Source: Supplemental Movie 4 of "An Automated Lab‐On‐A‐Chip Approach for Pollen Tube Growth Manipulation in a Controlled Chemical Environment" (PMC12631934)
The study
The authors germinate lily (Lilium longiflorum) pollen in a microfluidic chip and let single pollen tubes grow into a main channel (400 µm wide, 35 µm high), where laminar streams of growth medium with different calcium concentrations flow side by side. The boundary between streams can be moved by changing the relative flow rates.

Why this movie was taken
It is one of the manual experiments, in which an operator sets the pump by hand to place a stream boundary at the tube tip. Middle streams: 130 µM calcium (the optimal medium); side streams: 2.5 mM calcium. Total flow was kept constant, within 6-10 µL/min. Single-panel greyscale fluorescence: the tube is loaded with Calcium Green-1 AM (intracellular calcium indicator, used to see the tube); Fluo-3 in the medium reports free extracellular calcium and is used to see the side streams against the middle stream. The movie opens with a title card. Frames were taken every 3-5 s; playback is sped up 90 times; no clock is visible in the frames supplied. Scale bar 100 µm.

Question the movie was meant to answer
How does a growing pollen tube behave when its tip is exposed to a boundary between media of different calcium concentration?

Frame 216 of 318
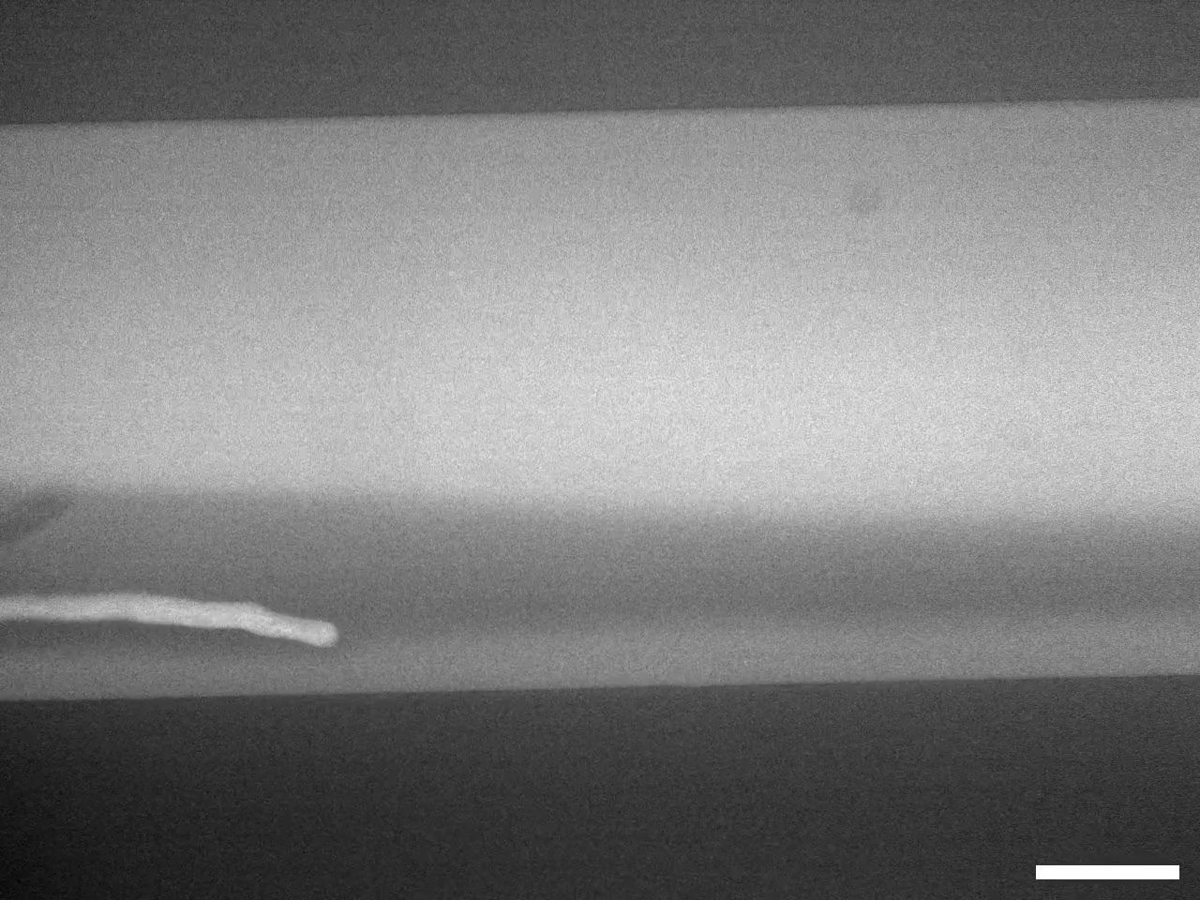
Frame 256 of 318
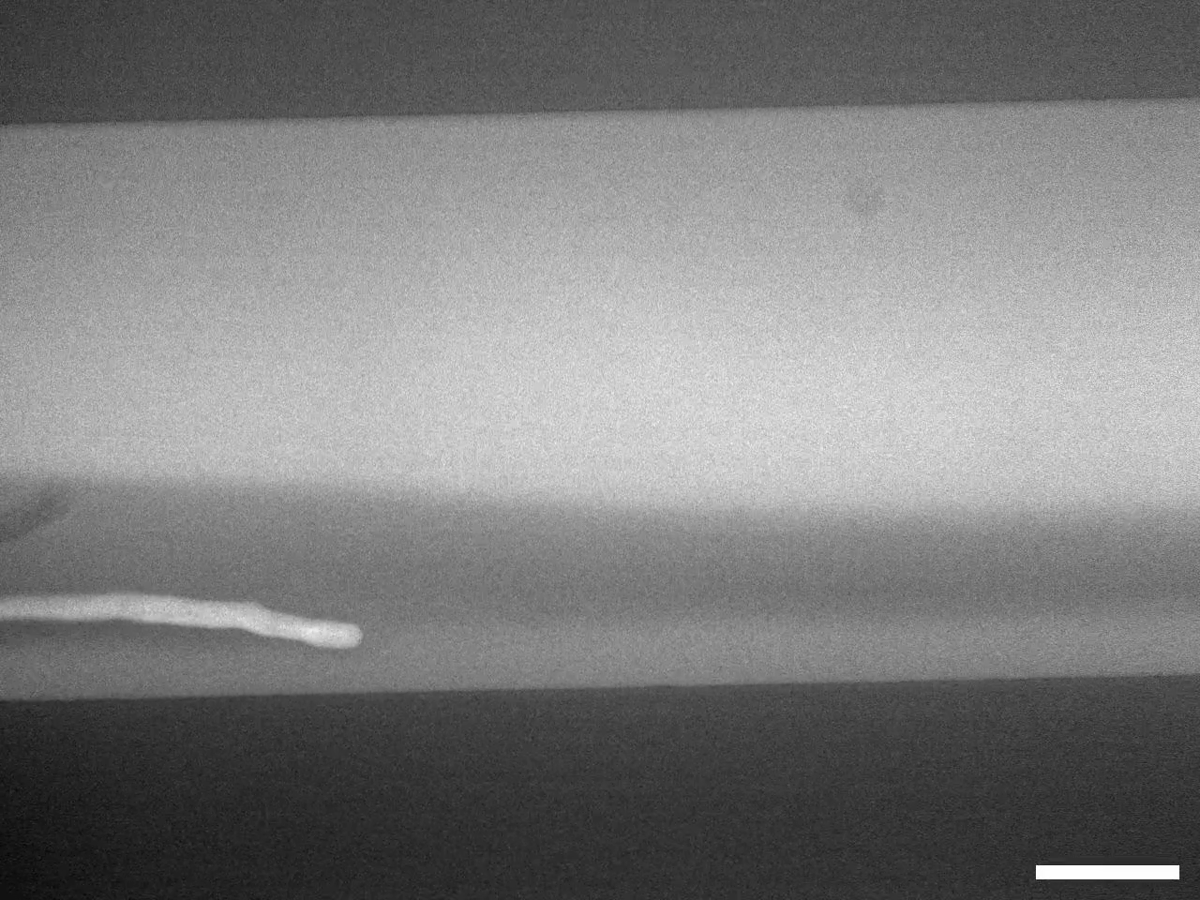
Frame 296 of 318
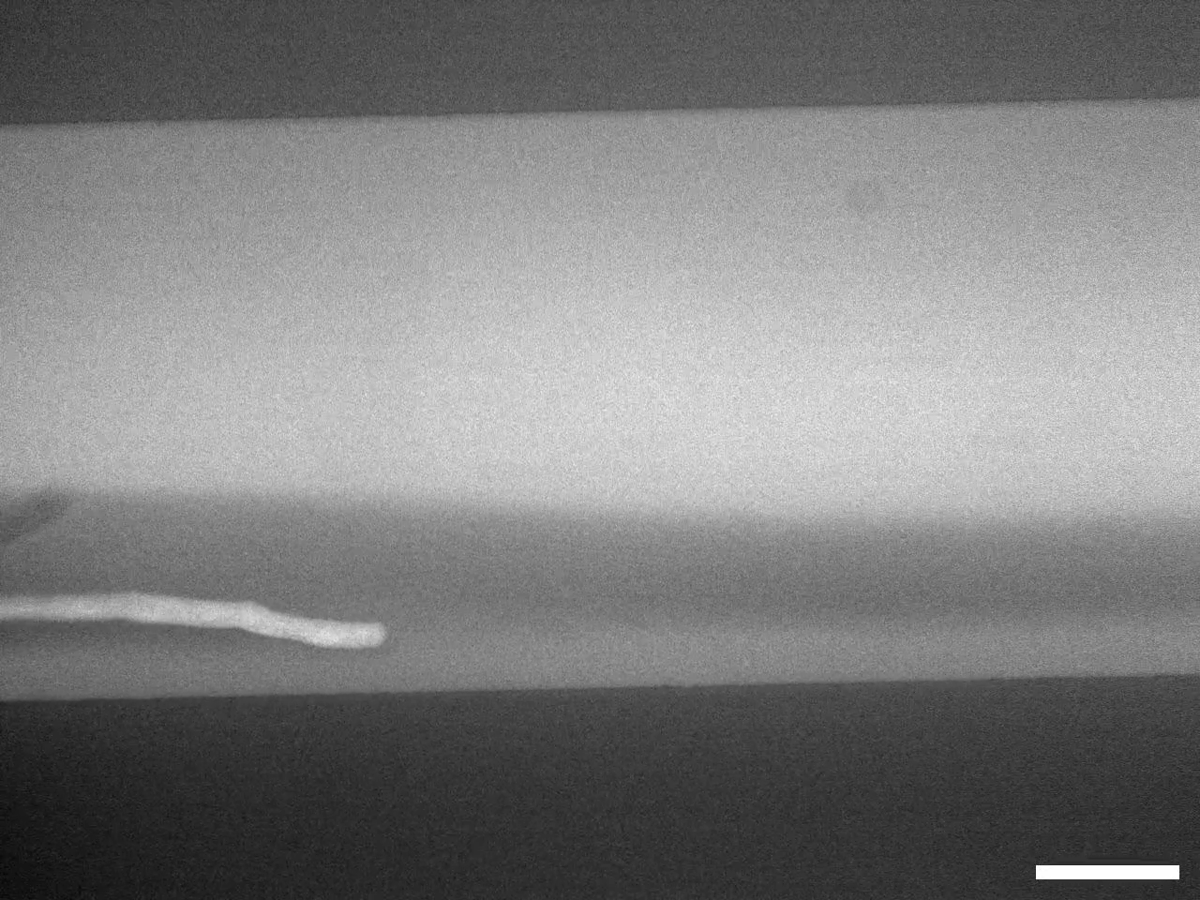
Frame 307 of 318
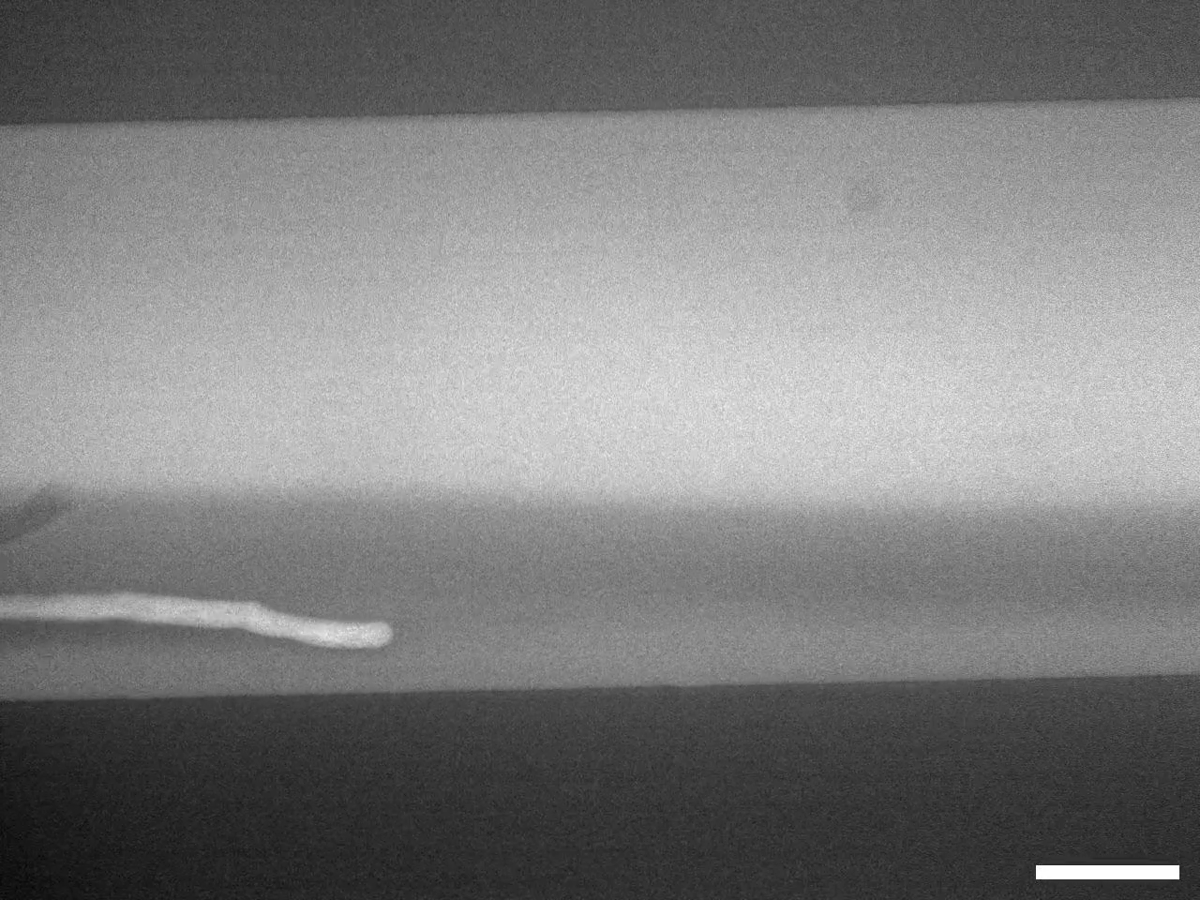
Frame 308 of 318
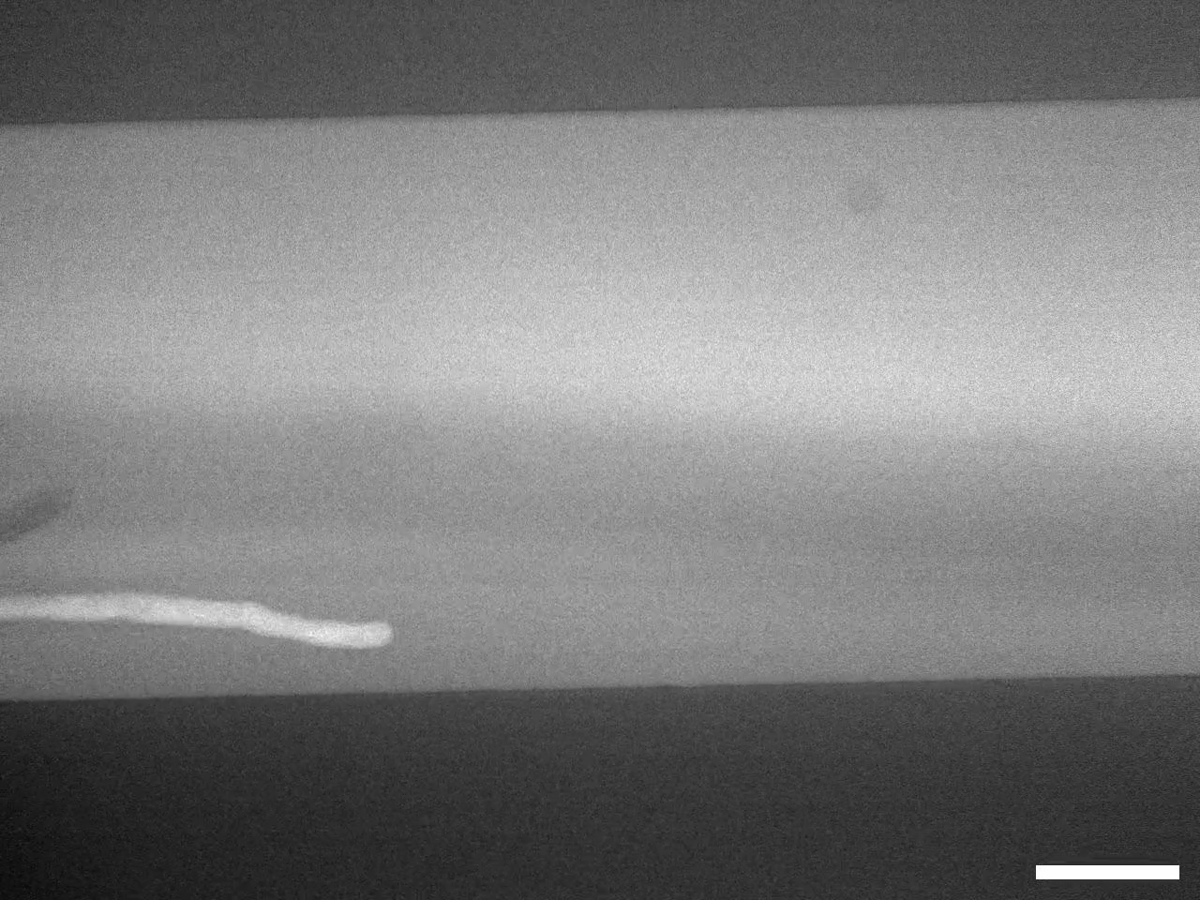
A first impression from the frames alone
Second turn away from the richer side develops in a lasting gradient and brings the tube back to its original axis. In the frames, the new wall goes from slanting toward the nearby wall to roughly parallel to the channel, while the older hook stays fixed and the wall-facing flank stays in brighter Fluo-3. This is the best evidence here for steering away from high calcium. The final heading is also close to that of the shank before the first hook, so the whole path is one shallow S. Inference: besides calcium avoidance, the cell may have an intrinsic tendency to recover its axis, may meander at a wavelength of several tube diameters, or may align with flow. Calcium avoidance would predict continued turning past parallel while the gradient lasts; axis recovery would predict stopping at parallel. By frame 307 the tilt beyond parallel is only slight, so the two are not separated.

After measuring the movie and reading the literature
Pollen tube swings back from second calcium stream
After bending away from one calcium-rich stream, this single lily pollen tube bent back to about its starting direction when a second calcium-rich stream lay on its other side; the source paper already labels and plots this as its second turn.

The decisive control, an equal-calcium second stream beside a tube that has already turned, is not in these movies, so the cause of this turn is inferred.

The first reader saw a lily pollen tube, hooked away from one calcium-rich stream, bend back with a second rich stream along the near wall, ending close to its first direction. The reader could not separate calcium avoidance from a tendency to regain the axis.

The bend is real, in one tube. Older wall stays in register while about 51 µm of new wall is added, so it is growth. Reading the fixed wall as a record, slope toward the wall is 19° at the first hook, falls to 10.5°, rises to 15° in wall laid down near frame 185, then falls to about -2°. The dye is brighter on the wall side throughout that last fall.

Three measurements complicate a simple avoidance story. For about a minute after the wall side became the brighter, the tube tilted 3-5° further toward it. Part of the first tilt was lost before the second stream was stably in place. And the tube ends only 0.6-3.3° past parallel, depending on how much of the tip is measured; the authors' tracker gives about -9°.

Still, turning did not slow at parallel (-3.1 then -3.6°/min), and other movies favour avoidance. The tip turns away from the richer side in 5 of 5 movies opened, two of them judged by eye. It reverses in 2 of 2 other tubes given both sides. In the two tubes where an unprompted return could show, none occurred: S3 kept turning away until the lower interface was applied, and S5 stayed about 60° off the channel. Those also speak against flow alignment. The paper reports no turns in 14 equal-calcium control tubes, five with a dye boundary.

The paper already shows the event: Figure 2e marks turn #2 and Figure S13e plots it. Nearest outside work is fungal: hyphae that regain direction after obstacles and hyphae that turn repeatedly at laminar boundaries.

Conclusion: observation confirmed; avoidance likely, about 78%; axis recovery unneeded but not excluded, about 12%. The delay and the early loss of tilt are single-tube details mixed with flow changes. Withholding the second stream after a first turn, in many tubes, would test whether tilt falls by itself.

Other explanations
1. Intrinsic axis recovery, about 12%. For: the final heading is within 2-6° of the start; tilt had already fallen before the wall side was stably richer; S6 also ends near its starting heading (-34 to -47°) and S3's last turn is back toward its first heading, though an opposed gradient would give the same sign. Against: no slowing at parallel; S3 turned further away instead of returning until the lower interface was applied, and S5 stayed 57-63° off: 0 of 2 unprompted returns. Such recovery is known in fungal hyphae after obstacles.

2. Spontaneous meander, about 6%. For: the shank already wobbles by 1-7°, the heading shows smaller swings of a few degrees, and the S6 tube entered wavy. Against: the three published control traces stay within a few degrees for 7-10 min; turn direction follows the rich side in 5 of 5 movies.

3. Flow alignment, about 3%. Against: S3 was near 0° at frame 221 and then turned to 48°; S5 grew about 60° across the flow. For: this tube ends near the channel axis.

4. Passive bending or tracking artefact, about 1%. Against: older wall stays in register, and two measures agree.

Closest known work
Nearest: PMC12631934 (the source; opened): the same turn, marked and plotted. Left as new: only the comparison with axis recovery, the delay of about 1 min, and the early loss of tilt, each in one tube.
PMC6613077 (opened, passages): Neurospora hyphae return to their first direction after an obstacle, through the Spitzenkörper. Same idea as rival 1; other organism, mechanical cue.
PMC11288418 (opened, passages): Aspergillus hyphae in two adjacent laminar flows turn repeatedly at the boundary and stay on one side. Same kind of behaviour; fungus, pH and nutrients.
PMC6404937 (opened, passages): Torenia pollen tube attraction in microslits; no reversed gradient.
PMC4107278 (opened, passages): sideways oscillations of the tobacco tube apex, not heading over tens of µm.
PMC6092427 (abstract only): lily tubes pulse every 6.3 µm, shorter than this bend.
PMC5698331 (abstract only): exocytosis and ROP1 steer pollen tubes; mechanism not tested here.

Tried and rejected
Rejected: my own earlier dating of the turn to frame 194-200 from the 28 px heading, which lags; the fixed-wall record dates it to about frame 187 on. Rejected: a firm overshoot claim, since it ranges from 0.6 to 3.3° past parallel with segment length. Raw dye counts differed by only 4-12 units under uneven light, so I flat-fielded. S5 frames 62 and 100 were mis-segmented and are not used. S6 needed a ridge filter; its values are rough. The 16 px heading after frame 308 is not used because flow and background change there. Passive deflection was tested and rejected for the window.

